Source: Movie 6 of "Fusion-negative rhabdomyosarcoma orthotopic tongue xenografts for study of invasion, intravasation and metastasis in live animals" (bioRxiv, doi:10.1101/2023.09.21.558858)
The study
The authors inject cells of the human fusion-negative rhabdomyosarcoma line RD into the tongues of female athymic nude mice. They follow the tumours with bioluminescence, histology, RNA sequencing and two-photon microscopy in live, anaesthetised mice, and compare the tongue with other injection sites.

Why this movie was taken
It is part of the high-resolution time-lapse imaging of tumour cells near tongue vessels. RD cells stably express cytosolic EGFP (green). Blood vessels are white, labelled by fluorescent anti-CD31 antibody injected into the tail vein about 20 min before imaging. There is one panel. Each frame is a maximum projection of a two-photon z-stack (2 µm steps). No drug treatment is described. The day after injection is not stated for this movie; such vessel imaging was generally done at 3-7 days. Scale bar 10 µm. The printed clock runs from 0 to about 31 min 48 s, but the caption says about 13 min; this mismatch is unexplained. The file has 100 frames, about 31 of them distinct.

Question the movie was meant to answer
How do the shape and position of a tumour cell near a blood vessel change over time, if at all?

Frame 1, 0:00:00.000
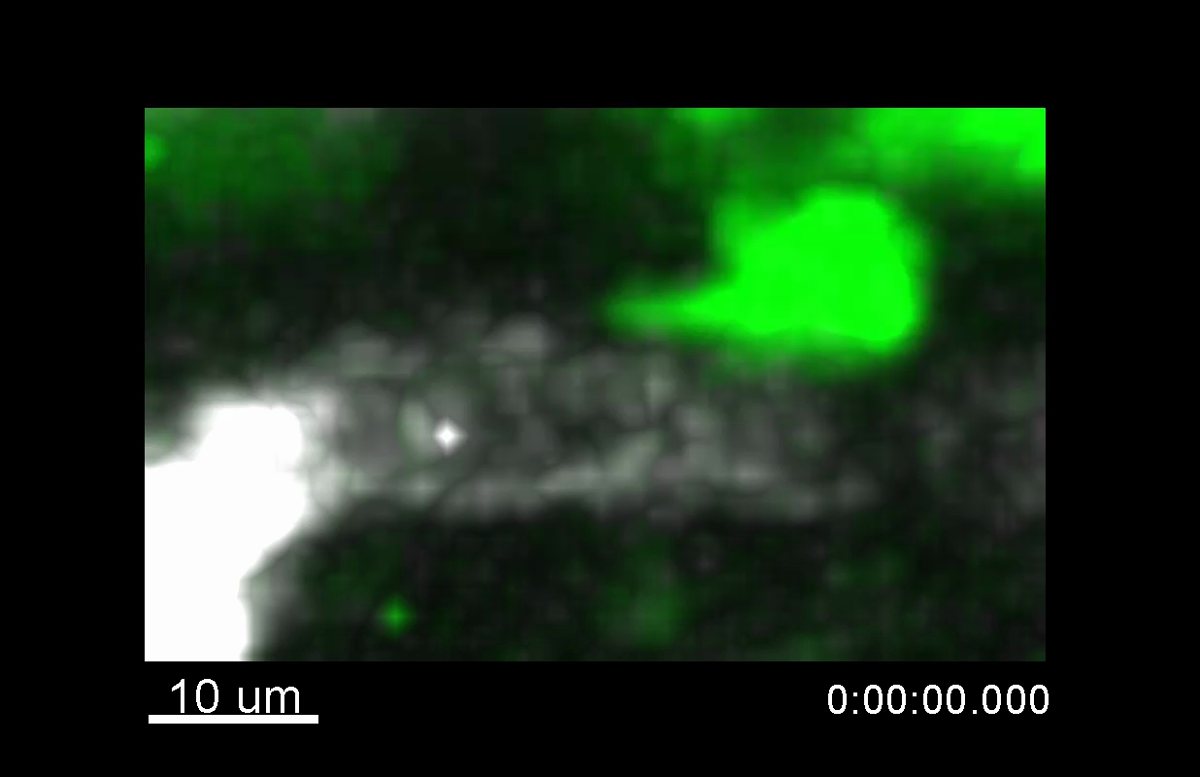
A human rhabdomyosarcoma cell sits against a small vessel in the tongue of a living mouse, already polarised along it. Its EGFP-filled body, about 12 µm across, narrows into a single process roughly 7 µm long that runs nearly parallel to the vessel, toward a much more strongly CD31-labelled vessel segment. Neighbouring tumour cells lie on the side away from the vessel.

Endothelial cells form the vessel wall and carry CD31 at their junctions and surface, so antibody injected into the blood labels them from the lumen. The adjacent segment, about 11 µm wide and so capillary- or venule-sized, labels weakly and in patches. Less antibody may have reached it, or it may carry less CD31; one frame cannot separate these.

In other migrating cells, actin polymerisation extends protrusions, adhesions to matrix grip, and myosin contraction pulls the body along; vessel walls, with their basement membrane, often serve as tracks. The movie tests whether this cell does that, crawls into the vessel, or merely holds its shape. The process could be a leading protrusion, a trailing tail or a stable anchor. The cell's lower edge overlaps the vessel margin, but in a projection through depth this does not prove contact, and nothing yet shows entry.

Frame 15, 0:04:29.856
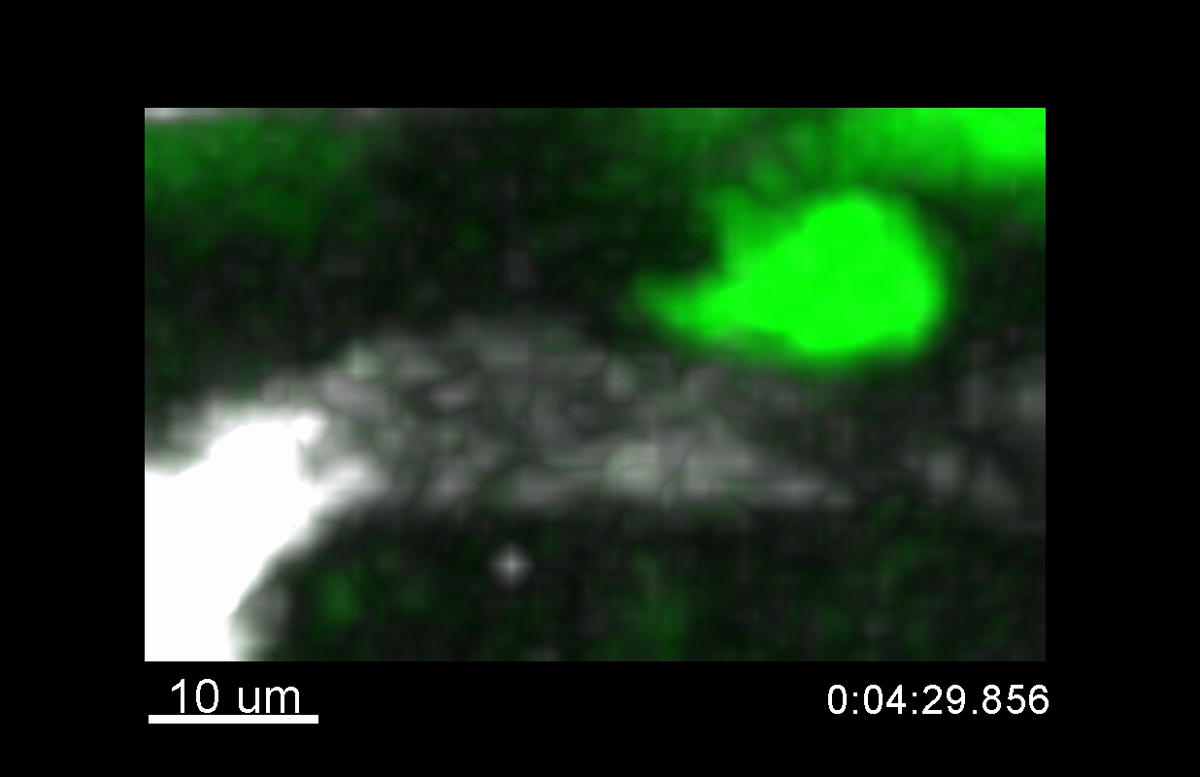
The tumour cell begins to pull in its process and round up slightly, with no sign of advance toward the strongly labelled vessel segment. For almost three minutes of printed time the process keeps its reach while its base thickens. It then shortens and dims, its tip ending nearly 2 µm back. The opposite side of the body bulges about 1 µm away, and the shoulder facing away from the vessel fades, leaving a rounder, more compact body.

Actomyosin contraction could draw the process in and return cytoplasm to the body, as in other cells when adhesions weaken; neither is labelled here. A small tilt or depth shift in the living tongue could also dim thin parts, and the bright vessel's edge changes too, so only a modest retraction is likely.

This weakens the idea of a steadily extending leading protrusion, while tail retraction or probing remain possible. The cell stays beside the vessel without visible entry. The vessel's CD31 patches keep changing at noise level, so they reveal no endothelial remodelling.

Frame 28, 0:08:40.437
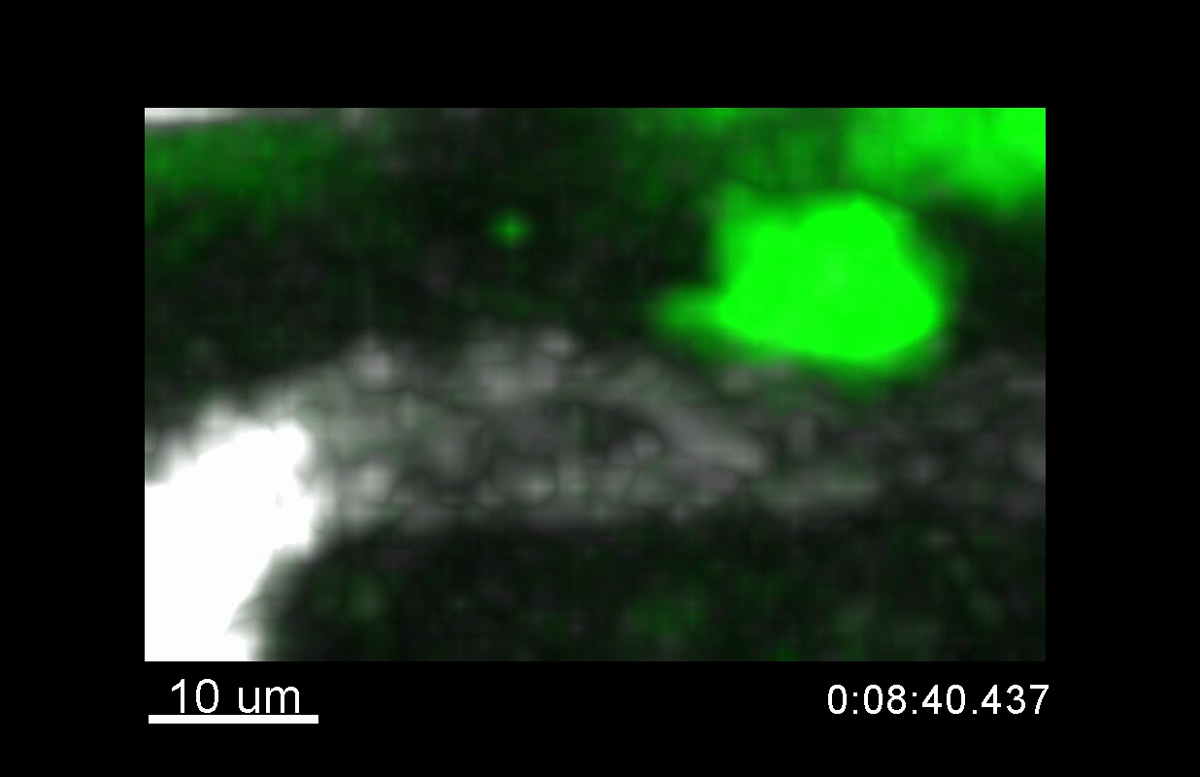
The tumour cell stays in place beside the vessel while its shape shifts from a tapered body to a blunter one. The process does not withdraw steadily: at about 5:47 it fills brightly with EGFP again along nearly its former length, then dims, and by 8:40 only a faint stub remains, its tip roughly 1 µm shorter. Meanwhile the shoulder facing away from the vessel refills, so the fading noted earlier was reversible and not a lasting rounding-up.

Cytoplasm is probably being redistributed from the process into the adjacent body, perhaps by cortical contraction, with weak or short-lived adhesion at the tip. Slight changes in depth could contribute, since a thin process loses signal first.

The opposite end of the body barely moves, which argues against tail retraction during forward migration and fits local probing better. The slight shift of the cell's lower edge toward the vessel is too small to show contact or entry.

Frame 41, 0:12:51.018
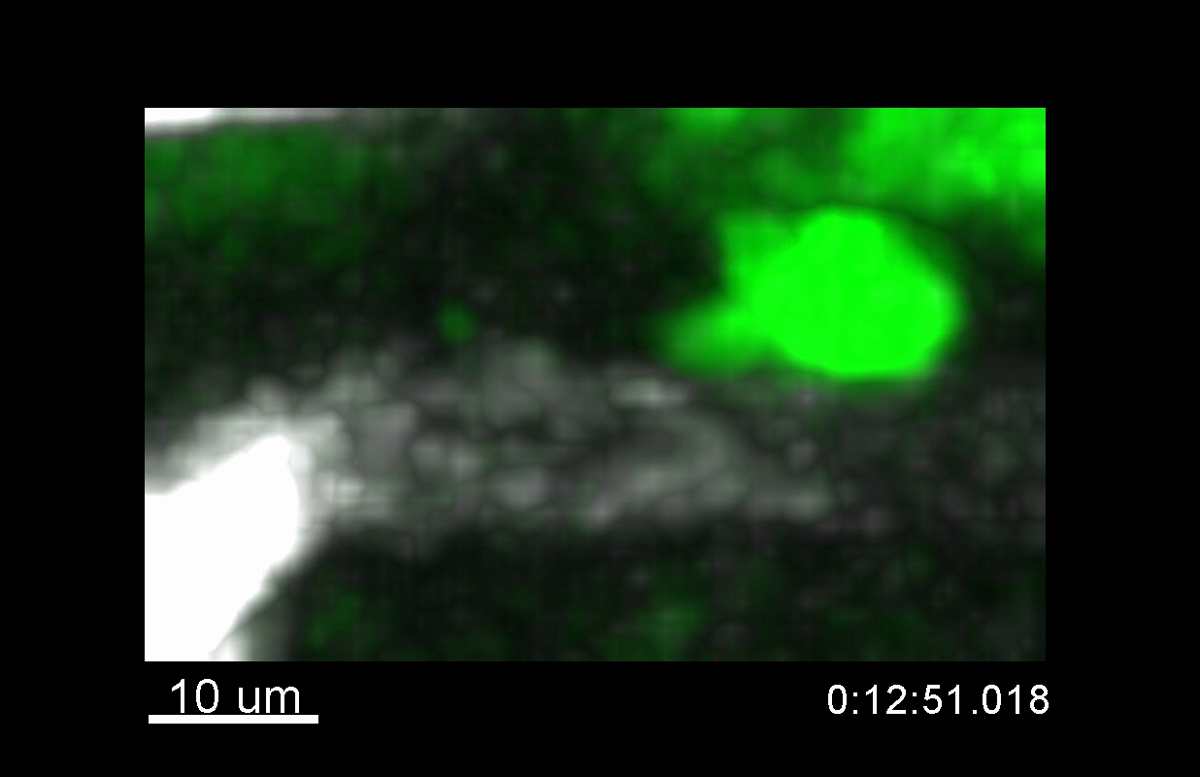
The tumour cell rebuilds its process instead of losing it, while its body rounds up beside the vessel. By about 10:00 the process is a short, blunt bulge. By 11:00 EGFP-filled cytoplasm has broadened its base, and by 12:12 it is a distinct knob joined to the body by a narrower neck. At 12:51 it is a wider, dimmer lobe tilted toward the vessel, reaching about as far as at 8:40, so the decline noted then was not a final withdrawal.

At the same moment an isolated EGFP patch about 2 µm long appears some 10 µm beyond the lobe, beside the vessel margin and roughly in line with the process. It may be a swelling on a process too thin to see, a cell fragment or part of another cell; nothing visible links it to the body yet.

Repeated filling and emptying at one site suggests a persistent protrusive pole, probably local actin assembly or pressure-driven blebbing alternating with cortical contraction. Without an actin or membrane marker these cannot be separated, and small depth shifts may account for some of the dimming.

The body does not follow the process; its far edge even lies slightly less than 1 µm the other way. Its shift toward the vessel is shared by the strongly labelled vessel, so neither true approach nor entry is shown. Probing in place still fits best.

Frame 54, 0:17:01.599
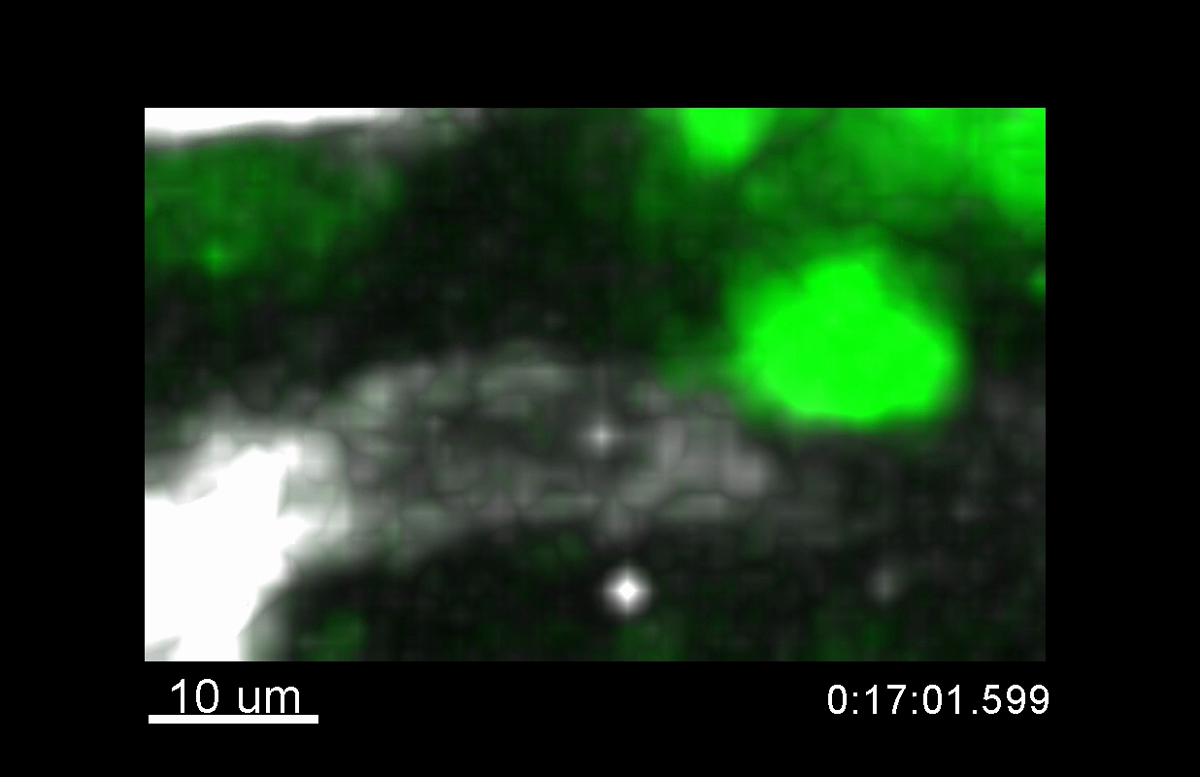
The tumour cell re-extends its process along the vessel, then appears to lose it twice, without convincingly travelling. By 14:08 the broad lobe has narrowed into a slender finger reaching about 1-2 µm farther along the vessel, while the shoulder facing away from the vessel sharpens into a second point. An isolated EGFP patch lies about 5 µm beyond the finger, and a fainter one returns there at 16:23. Two projections on one side of the body suggest local actin-driven extension more than a single bleb, though neither actin nor membrane is labelled.

The losses coincide with body movement. Its centre moves about 2 µm toward the vessel at 15:44, and both finger and patch fade; it returns by 16:23, and both reappear; it moves about 2.5 µm again by 17:01, leaving only a faint stub and a rounder body. Neighbouring tumour cells shift the same way at the same moments, about half as far, while the strongly labelled vessel moves only a few tenths of a micrometre.

Tissue displacement or tilt, probably carrying the thin process out of the imaged depth, explains these reversals better than two rapid retractions and regrowths. The recurring patch makes a long, mostly unseen process more plausible, but no link is visible. Overlap with the vessel margin still does not show entry.

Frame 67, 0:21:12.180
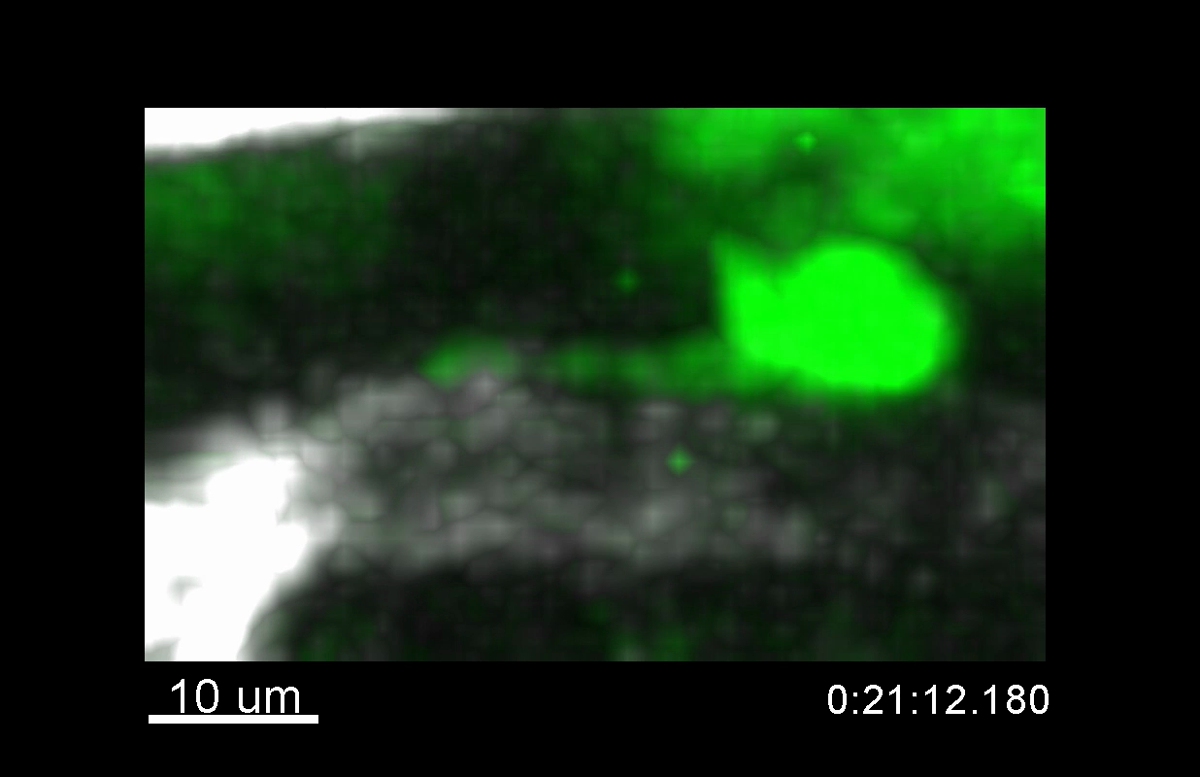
The tumour cell now shows a far longer process along the vessel margin, while its body stays put. Only a stub is visible until 18:18, while the body is still displaced toward the vessel. As the body moves back, a thin process returns at 19:16, reaching about 9 µm, with a faint EGFP patch ahead of it, close to where the isolated patch lay at 12:51 and 13:48. At 21:12 that patch brightens and the whole line spans about 18 µm, with only a short dim gap before the patch. The shoulder facing away from the vessel also sharpens into a spike.

Because the patch was there before the link brightened, an existing thin process probably filled with cytoplasm or returned to the imaged depth, rather than growing its full length by actin assembly now. The patch's outer edge does lie about 2 µm farther along the vessel at 21:12 than at 20:14, so some extension may be starting. The patch could still belong to another cell. The apparent loss at 17:01 was therefore probably not full retraction, and the 7 µm length first noted may be an underestimate.

The body's far edge barely moves along the vessel, and its earlier approach reverses as body and vessel separate by a few micrometres. This fits anchored probing along the vessel wall, without entry.

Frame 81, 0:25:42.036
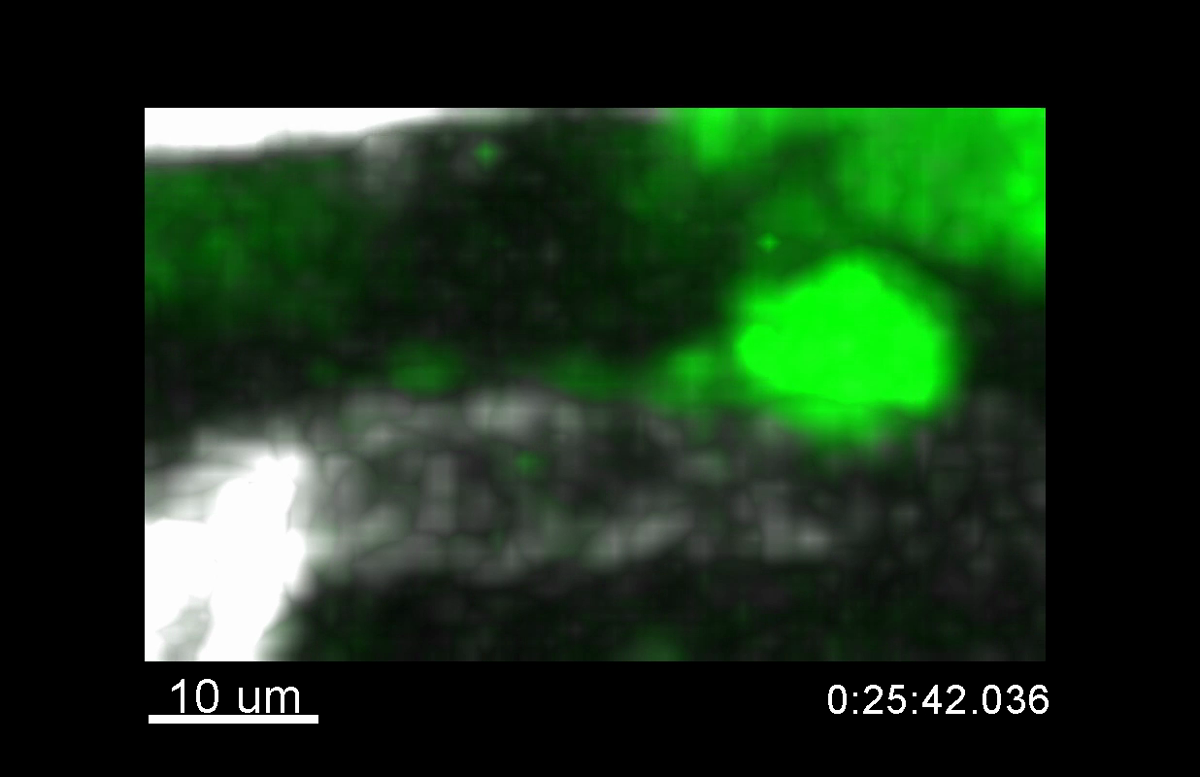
The tumour cell extends its thin process along the vessel while its body stays anchored. At 22:29 and 23:27 EGFP runs without a break from the body to the outlying swelling, so in projection the swelling is part of this cell's process, and a separate cell is now unlikely. From 23:27 a faint tip reaches ahead of the swelling. The outer end advances in every stack, from about 18 µm from the body at 21:12 to about 25 µm at 25:42, toward the strongly labelled segment. That vessel barely moves along this axis, so drift does not explain the advance.

The rate is about 1.4 µm per minute of printed time, or nearer 3.5 if the caption's duration is right. Filopodia of cultured cells lengthen at roughly 3 µm per minute (PMC5651867), so actin-driven tip growth fits. Cytoplasm filling a process already there is still possible, because actin is not labelled. The swelling lags behind the tip, moving outward about 2 µm by 24:24 and then back about 1 µm, as a bead of cytoplasm might.

By 25:42 the links are dim and interrupted again. The spike on the shoulder facing away from the vessel blunts from 22:48 and is gone, so the vessel-aligned protrusion outlasts it for now. A faint fringe over the vessel margin comes and goes; it could be a brief bleb or tissue motion, and does not show entry.

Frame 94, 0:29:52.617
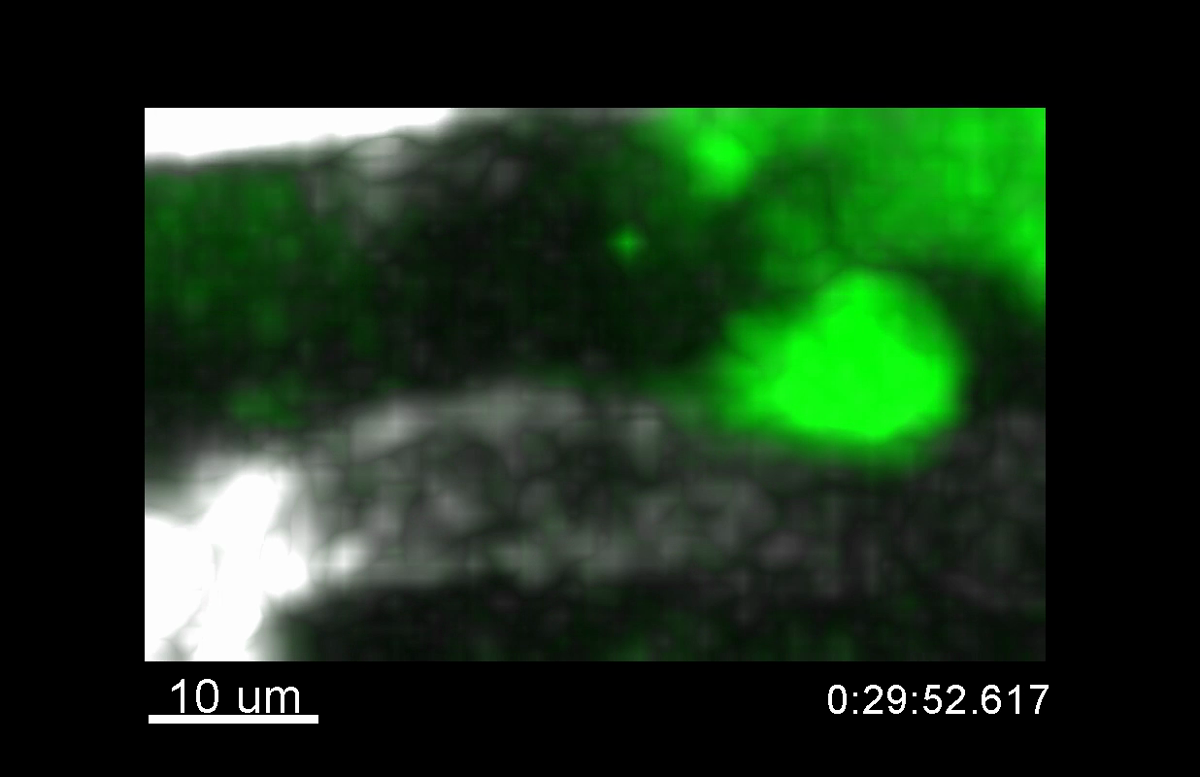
The tumour cell stays anchored while the end of its process lies still farther along the vessel, now beside the strongly labelled segment. Around 26:59, as the body again shifts toward the vessel, the mid-line swelling and most of the line fade. By 27:37 a patch is visible about 28 µm from the body. Its outer edge lies about 3.5 µm beyond the faint tip last seen at 25:42; it goes about 1 µm farther by 29:14, when the patch is brightest, and holds there as it dims by 29:52.

This continues the earlier advance at about 1.5 µm per minute of printed time, then stops, so a growing or progressively filling tip explains it without any sudden jump. The earlier swelling did not itself travel that far: a weak spot remains near its old place at 28:54. Most of the stretch between body and patch is unlabelled in these stacks, so a detached fragment or another cell's process cannot be excluded.

The spike facing away from the vessel returns by 27:37 and that side is ragged by 29:52, so the vessel-aligned process has not suppressed protrusion elsewhere. The body's shift of about 1 µm toward the vessel is largely shared by the strongly labelled vessel, so the tumour cell shows neither translocation nor entry.

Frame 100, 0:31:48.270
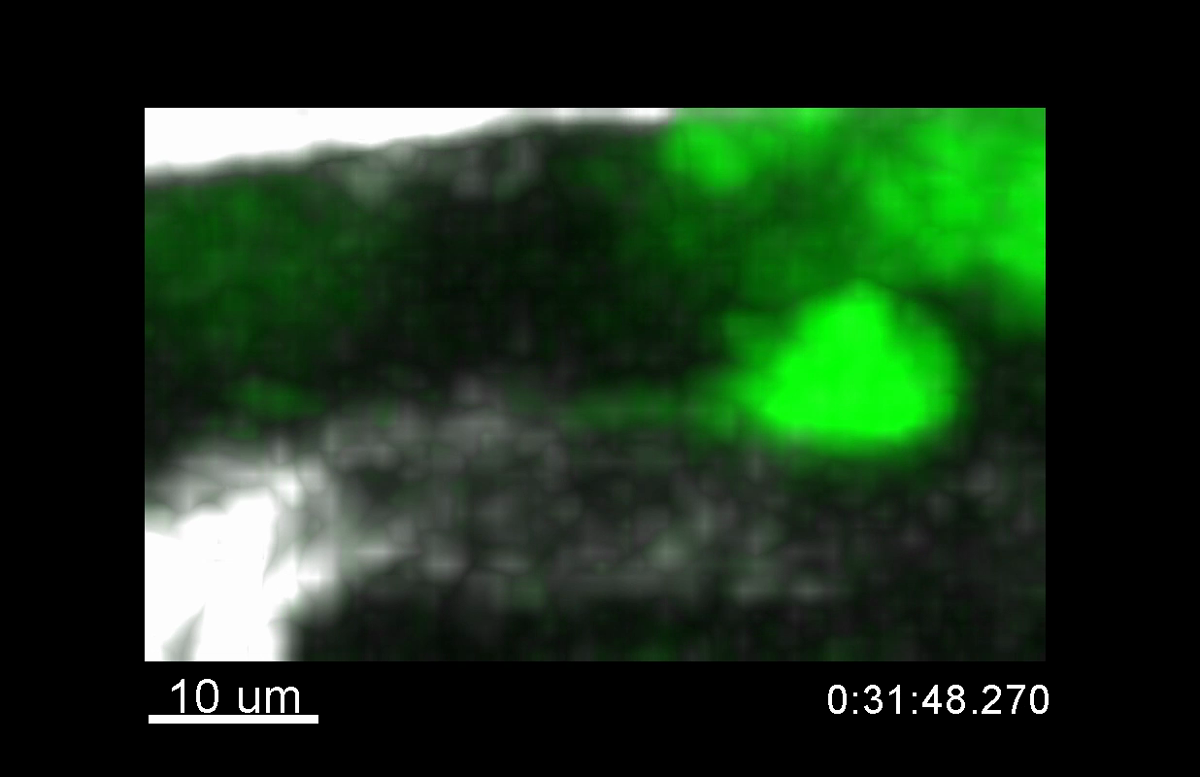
The tumour cell ends the movie anchored beside the vessel, with its thin process visible again along the vessel margin. By 30:50 EGFP fills a tapered base that thins into a line about 11 µm long, and a much fainter, beaded trace runs on along most of the remaining 15 µm to the distal patch. At 31:48 the base has narrowed and the line remains, but the faint trace is lost again. The patch, nearly 30 µm from the body, is still within about 1 µm of its earlier place, and its outer edge has stopped advancing.

The trace, though seen in one stack only, supports one continuous process from body to patch, parts of which are usually too thin or out of depth to see. The stable end suggests that extension has paused, perhaps because the tip has gripped the matrix near the strongly labelled vessel; no adhesion marker tests this. The spike facing away from the vessel blunts, then faintly returns, so that side also keeps fluctuating.

The far edge of the body barely moves, and the fringe over the vessel margin thins without any sign of entry. Over the whole movie the cell changes shape repeatedly and lengthens a process beside the vessel, but its body does not translocate. This fits vessel-aligned probing or a long-lived anchor; slower migration could go unnoticed in so short a recording.

